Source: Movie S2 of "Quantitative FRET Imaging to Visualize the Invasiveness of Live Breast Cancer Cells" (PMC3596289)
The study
The authors build and compare FRET biosensors for the membrane-anchored, matrix-cutting protease MT1-MMP, and use the one called AHLR to measure protease activity in single live cells of several cancer lines.

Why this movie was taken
It belongs to the adhesion assay. A live MDA-MB-231 human breast carcinoma cell transfected with the AHLR biosensor was dropped onto cover glass coated with fibronectin, a matrix protein, and filmed from then on without MMP inhibitor. The cell followed is at the centre of the frame. The biosensor (ECFP donor, cleavable peptide, YPet acceptor) sits on the outer face of the plasma membrane; cutting it separates the two proteins and raises the ECFP/FRET ratio. Left panel: DIC. Right panel: ECFP/FRET ratio of the same cell in false colour, blue for low and red for high ratio; brightness follows ECFP intensity. 100x objective, 37°C. The printed clock runs from 1 to 74 min over 74 frames, about 1 min per frame. No scale bar in the frames.

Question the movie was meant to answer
Does the biosensor ratio change while a cell adheres to fibronectin, and if so, when and where in the cell?

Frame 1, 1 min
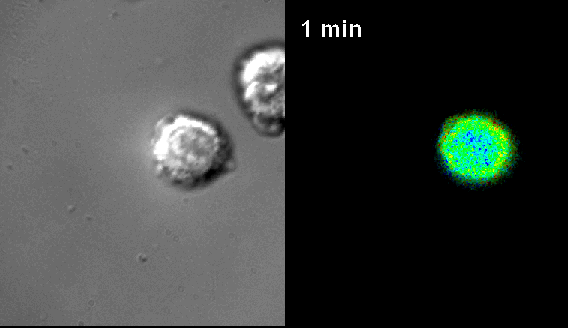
This breast carcinoma cell has only just landed on fibronectin and has not begun to spread: it is a compact ball with a rough, knobbly surface and no flat lamella around it. In such cells, integrins normally bind fibronectin, cluster and signal to the actin cortex, which then pushes thin protrusions outward and flattens the cell. MT1-MMP is a transmembrane protease whose catalytic domain faces outside; exocytosis delivers it to the surface and endocytosis removes it, so adhesion could change both how much is exposed and where.

AHLR sits on the same outer face. Because a cut is irreversible, its ECFP/FRET ratio reports the balance between accumulated cleavage and supply of fresh, intact sensor, not instantaneous protease activity. The experiment asks whether attachment shifts that balance, and in which part of the membrane.

At this starting point the ratio is low to intermediate over the cell body, lowest centrally, so much of the sensor is probably still intact. The higher values scattered around the rim lie where ECFP is dim and the ratio noisy, so they are weak evidence for local proteolysis. The neighbouring cell, also round, gives no biosensor signal and is probably untransfected.

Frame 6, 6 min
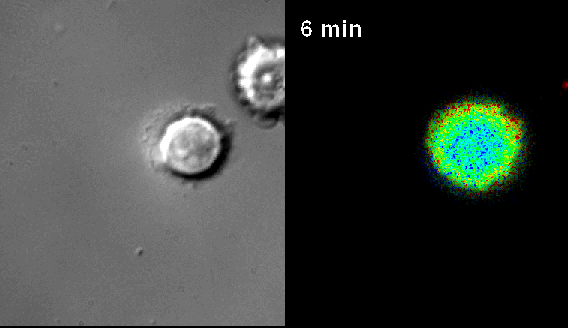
The cell has engaged the fibronectin and started to spread. By 3-4 min it pushes a thin lamella out on one flank, away from the neighbour, and by 6 min this veil reaches around much of the cell, with short spikes at its edge. Such sheets are typically driven by Rac- and Arp2/3-dependent actin assembly downstream of integrins. The knobbly cell body smooths into a dome as the sheet extends, so surface folds probably supply some of the new membrane, as unwrinkling does in spreading neutrophils [PMC5575107]. The neighbour keeps changing its blebs but stays round.

AHLR spreads outward with the membrane, and its ratio pattern separates: it falls over the cell centre while the margin rises, most consistently along the upper edge from 4 min. This could mean cleaved sensor is gathering, or MT1-MMP is being exposed, in the advancing membrane, leaving the thick centre dominated by intact sensor. However, the high values only partly match the lamella, and low values at the opposite rim suggest dim-edge noise or slight channel misalignment, so local activation remains unproven.

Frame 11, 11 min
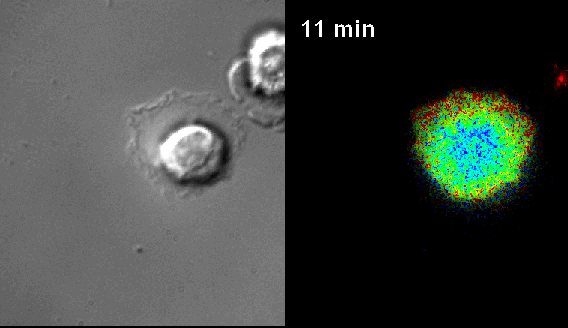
The cell moves from first attachment into active spreading, and its biosensor outline grows by about two fifths between 6 and 11 min. The lamella widens all round, with the strongest clear advance on the side away from the neighbour, where it forms an angular, ruffled corner by 10 min; the upper flank gains less. Actin assembly is probably outpacing retraction at the corner, while weakly anchored membrane folds back as ruffles. The body becomes smaller and creased, as expected if its surface is drawn into the sheet.

AHLR's high-ratio zone broadens from scattered rim points into a band from 8 min, and by 10-11 min it fills that corner. This match with the lamella strengthens the case for cleaved sensor in newly spread membrane. However, the thick body may look low partly because it holds intact intracellular sensor that surface MT1-MMP cannot reach, and the low fringe along the opposite edge still warns of misalignment.

The neighbour now forms large, changing blebs. It also shows a small high-ratio spot that brightens by 10-11 min, perhaps autofluorescence.

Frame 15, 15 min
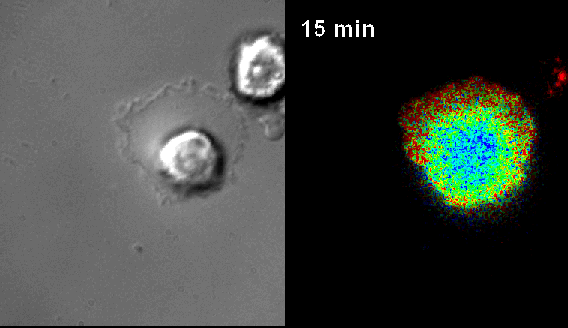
The cell keeps spreading but now unevenly: the lamella advances along the upper flank and the whole side away from the neighbour, while the edge facing the neighbour stops advancing from about 12 min. The edge moves in small, uneven steps with a scalloped, ruffled rim, probably because actin protrusion and local retraction compete while new integrin adhesions hold only part of the sheet. The body's surface creases fade, consistent with folds being drawn flat. The arrest comes as the lamella nears the neighbour at 12-13 min, so the other cell or its blebs may be blocking or inhibiting protrusion there; there is no obvious retraction.

AHLR's high-ratio band deepens with this growth, becoming a broad crescent over the upper flank and corner by 14-15 min, while the body stays low. A zone this wide is hard to explain by misalignment alone, and fits cleaved sensor in spread membrane. Yet dim autofluorescence could also raise the ratio in thin lamella, as it may in the neighbour's specks.

The neighbour stays round; its large blebs come and go within about a minute, so its cortex is probably rupturing or detaching and then contracting again.

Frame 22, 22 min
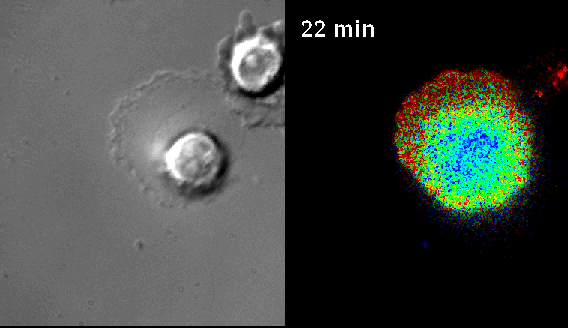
The cell is still spreading, but more slowly and only away from the neighbour. Between 15 and 22 min the half of its footprint on the free side grows by about a quarter: the outer flank and upper edge move out while the angular corner holds, so the margin fills into a smooth, finely ruffled arc. The edge facing the neighbour holds or slips back slightly. Actin assembly probably still outpaces retraction on the free side, with contact or crowding limiting the other. The body tightens into a smooth, round dome set off-centre, with the broad sheet on the side away from it. This is an early asymmetry, not yet migration.

AHLR's high-ratio crescent widens with this sheet and persists, while the body stays low. This fits cleaved sensor retained in attached membrane, but shows no sudden burst of proteolysis.

The neighbour, previously round and blebbing, pushes out broader, flatter protrusions from 19 min and by 22 min has a ruffled sheet beside it, so it too seems to begin spreading. Its sparse high-ratio specks extend toward the followed cell; if they are autofluorescence, the same background could inflate the ratio in the thin lamella.

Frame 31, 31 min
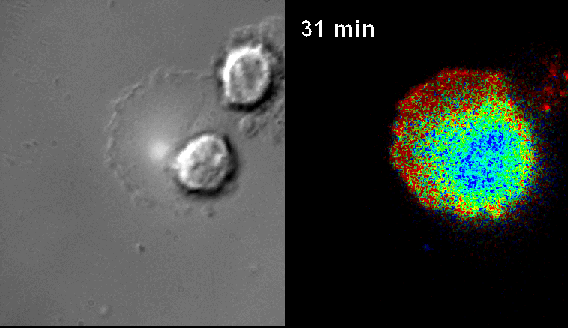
The cell polarises its shape while its lamella keeps growing slowly. Between 22 and 31 min the free half of the footprint gains about a seventh, with the upper and outer edges advancing together, whereas the edge facing the neighbour barely moves. The thick body shifts away from the broad sheet and, from about 27 min, turns from a round dome into a more angular mass. Uneven actomyosin tension between adhesions would do this. The bright patch beside the body is a fixed illumination spot, not a thickening of cytoplasm.

AHLR's high-ratio crescent becomes broader and more uniform by 28-31 min, taking up a larger share of the sheet. It grows faster than the sheet itself, which suggests cleaved sensor is accumulating there, not simply riding outward on new membrane. However, as the body moves off, dim lamella is also left behind, so background could contribute. Near the edge facing the neighbour the ratio drifts lower, though it flickers between frames.

The neighbour edges closer and elongates. It still makes rounded blebs, but a granular, flattened apron now persists beneath it, so its slow spreading continues.

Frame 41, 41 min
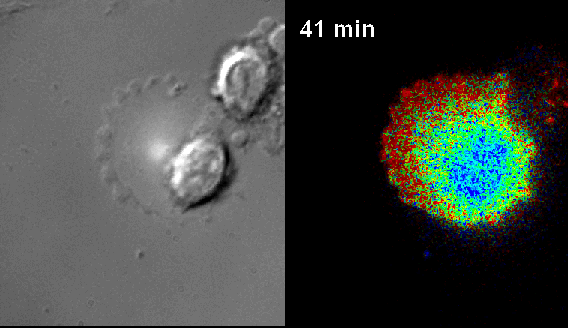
The cell finishes most of its spreading and now works its edge in local pulses. The far flank advances until about 40 min, adding roughly an eighth to the free half of the footprint, while the upper edge mostly stays put. From about 36 min the smooth rim breaks into rounded, fairly regular lobes, suggesting short protrusions or small blebs competing with actomyosin pull between adhesions. Facing the neighbour, the margin becomes concave beside a projecting corner. The corner moves outward while the recessed edge hardly moves, so protrusion beside a blocked or anchored edge explains this better than retraction. The body elongates and draws out a corner by 38-39 min, but no longer moves away from the sheet.

AHLR stays high in the lobed crescent and low in the body. The crescent widens until about 34 min and then changes little, so the accumulation inferred earlier appears to level off: cleavage and fresh supply may be near balance. But most of the outer rim now sits at the top of the display scale, so a further rise there could be hidden, and dim-lamella background remains possible.

The neighbour becomes more tapered, still blebs, and enlarges its granular apron.

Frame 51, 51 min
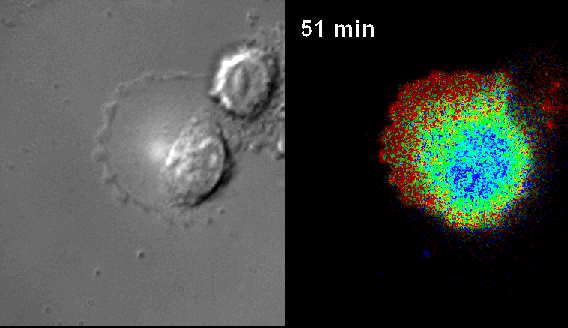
The cell holds its footprint while its thick body flattens onto the sheet. Up to about 44 min the body is compact and angular; from 46 min its granular contents broaden toward the neighbour, and by 51 min its relief has dropped by about a quarter and its sharp corner is gone. Lower cortical tension, or stronger traction from adhesions on that side, could do this. The outer edge stays lobed and shuffles almost in place, while lobes become clearer and gain slightly along the lower margin. The upper edge runs to the neighbour's flank, so the two cells probably touch or overlap; there the biosensor outline stays concave.

AHLR keeps its high-ratio crescent over the outer sheet, without clear widening. The lower margin, however, steps up at 44-45 min, as its lobes clear from the body, and stays higher through 51 min: cleaved sensor may be entering this strip, or a thinner edge may simply be less masked by the body. The low-ratio zone extends toward the neighbour with the flattening body, as expected if that region holds much intact sensor, although out-of-focus light from the body may enlarge it.

The neighbour keeps a round, blebbing top above a granular apron that now lies broadly on the substrate, with no smooth lamella.

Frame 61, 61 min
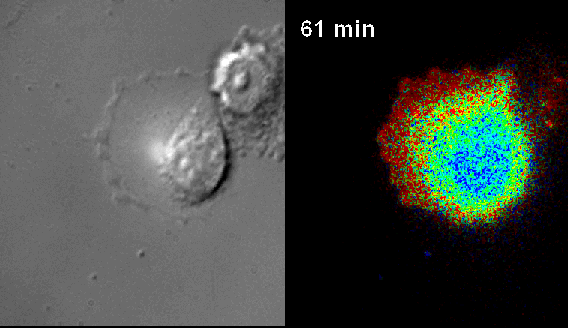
The cell keeps its footprint while its body goes on flattening and takes a teardrop outline tapering toward the neighbour. The taper is visible by 53-54 min and clearest at 61 min, with the neighbour's granular flank close against the body. The relief keeps falling as the taper forms, so this continues the flattening that began by 46 min and is not a renewed contraction. Traction from a firm anchor near the contact could draw the body out; crowding by the neighbour could also shape its straight side. Along the outer margin, lobes become less regular, with straighter or concave stretches between projecting points, as when membrane retracts between adhesions that hold.

AHLR keeps its high-ratio crescent over the outer sheet without net widening, and the body stays low, so the plateau continues through this change of shape. The lower margin dips modestly by 61 min but remains above its level before 44 min, so this is not clear evidence of reduced cleavage.

The neighbour keeps a round, blebbing top, while its granular flank stays spread beside the followed cell.

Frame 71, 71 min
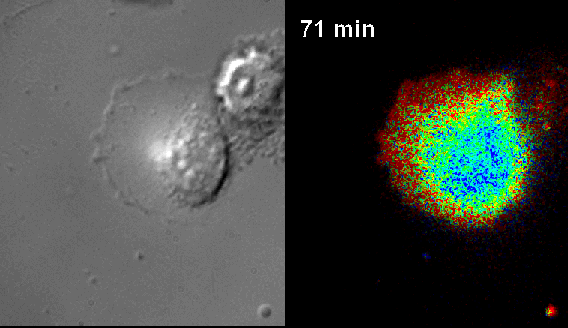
The cell's thick body settles further onto the sheet without enlarging its footprint. The teardrop's outline becomes less distinct from about 64-66 min, and by 71 min the body is a lower, broader mound with its granules spread nearer the sheet. Relaxing cortical tension, or steady traction by adhesions, could do this. Relief has now declined without recovery since about 40 min, so the body shows one slow flattening, with changes of outline along the way, and no cycle of contraction and relaxation. The outer margin smooths as its concave stretches partly fill in, so small protrusions may be catching up with the points that stayed anchored.

AHLR keeps its high-ratio crescent over the outer sheet and its low ratio over the body, with no sustained rise or fall beyond flicker, so the plateau outlasts this flattening. Higher values strengthen again along the lower margin. A fluorescent particle drifts past at 68-72 min; it splits into high and low halves at 70 min, as movement between the two channel exposures would produce, so its ratio says nothing about cleaved sensor.

The neighbour still blebs, its granular flank little changed.

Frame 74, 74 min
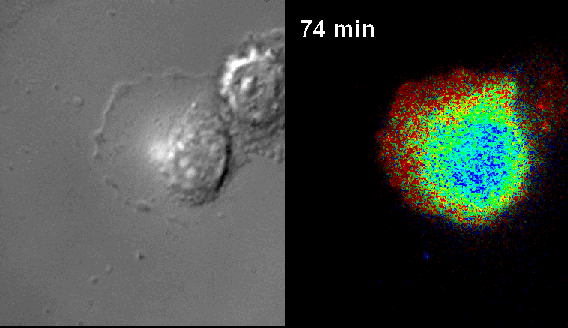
The cell ends the movie spread, anchored and nearly steady: over these 3 min its footprint and low, granular body barely change. Only the rim is still remodelling. Its upper outer stretch loses fine scallops and becomes a smoother, thicker ridge, while the lower outer stretch becomes faint and broken, with a short thickening by 74 min. Small ruffles or folds between adhesions could do this, though a slight focus change could also thin the visible edge.

AHLR keeps its high-ratio crescent in the outer lamella and its low ratio over the body; differences between frames are within earlier flicker. Across the movie, the ratio therefore rises mainly during spreading, in the thin sheet away from the neighbour, and then plateaus, although most of the rim reads at the top of the display scale. This fits cleaved sensor accumulating in attached membrane, with fresh supply balancing further cuts. In the study's inhibitor wash-out movie, a spread cell's thin sheet reads lower than its body under GM6001 and rises only after wash-out, so thinness alone need not give a high ratio. That is a different, brighter cell, so background remains possible here, and the movie alone cannot assign cleavage to MT1-MMP.

The neighbour keeps a rounded, blebbed top.

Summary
This breast carcinoma cell turns attachment into spreading. Integrins normally bind fibronectin and signal to actin, which pushes out a thin lamella while surface folds supply membrane. Surface MT1-MMP, which other work places in lamellipodia and adhesions [PMC11816416], can cut AHLR on the same membrane, so AHLR's ratio reports accumulated cleavage against fresh supply.

At 1 min the cell is a knobbly ball with a low to intermediate ratio. A veil surrounds much of it by 6 min, and spreading is fastest until about 15 min. It then slows but continues until about 40 min on the side away from the neighbour, whereas the edge facing the neighbour stops at about 12 min. From 22 to 31 min the thick body shifts off-centre. After 40 min the footprint is nearly constant: the edge pulses and forms lobes, and the body flattens steadily, losing about half its relief by 71 min and passing through a teardrop shape, probably as cortical tension falls or adhesions pull.

AHLR's high-ratio zone grows into a crescent over the outer lamella by 15 min, broadens until about 34 min, then changes little through 74 min. The ratio over the cell centre falls during the first 15 min or so and then stays low.

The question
Partly. AHLR's ratio does change as the cell adheres. At 1 min it is low to intermediate, with only scattered high values at the rim. High values form a band from 8 min and a crescent by 15 min, which broadens until about 34 min and persists to 74 min. They lie in the outer lamella, mainly away from the neighbour, while the centre drops during spreading and stays low. The lower margin rises later, at 44-45 min. This fits cleaved sensor accumulating in spread membrane. The later plateau is less certain, because most of the outer rim reads at the top of the display scale.

The movie does not settle the cause. Background in dim lamella could raise the ratio, and intact intracellular sensor could lower it over the body. The study's wash-out movie helps: with GM6001 present, another cell's thin sheet reads lower than its body, and both rise after wash-out, so a thin sheet is not bound to read high. But that cell is brighter, and without inhibitor or uncleavable sensor during adhesion MT1-MMP cannot be assigned.

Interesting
1. The side facing the neighbour. The lamella edge stops there at about 12 min while the rest grows for almost half an hour more, which makes the margin concave. The ratio near this edge also drifts down, mostly by 48-51 min as the thick body spreads that way. The arrest is clear; contact inhibition or simple blocking are guesses, and thickness may explain the lower ratio. Test: compare isolated and touching cells, with a membrane-volume marker and uncleavable AHLR.

2. The body flattens inside a steady footprint. Its relief falls without recovery from about 40 min, after edge advance has nearly stopped, so settling of the body is separate from lamella growth. The mechanism is a guess. Test: image myosin II and adhesions with a height measurement, then inhibit myosin or ROCK.

3. The neighbour spreads poorly. From about 20 min it builds a granular, blebby apron that becomes broad by 50 min, yet it keeps a rounded, blebbing top and forms no smooth lamella. It may have weak integrin engagement, high contractility or damage. The difference is clear, the cause unknown. Test: viability dye, active-integrin staining and ROCK inhibition.

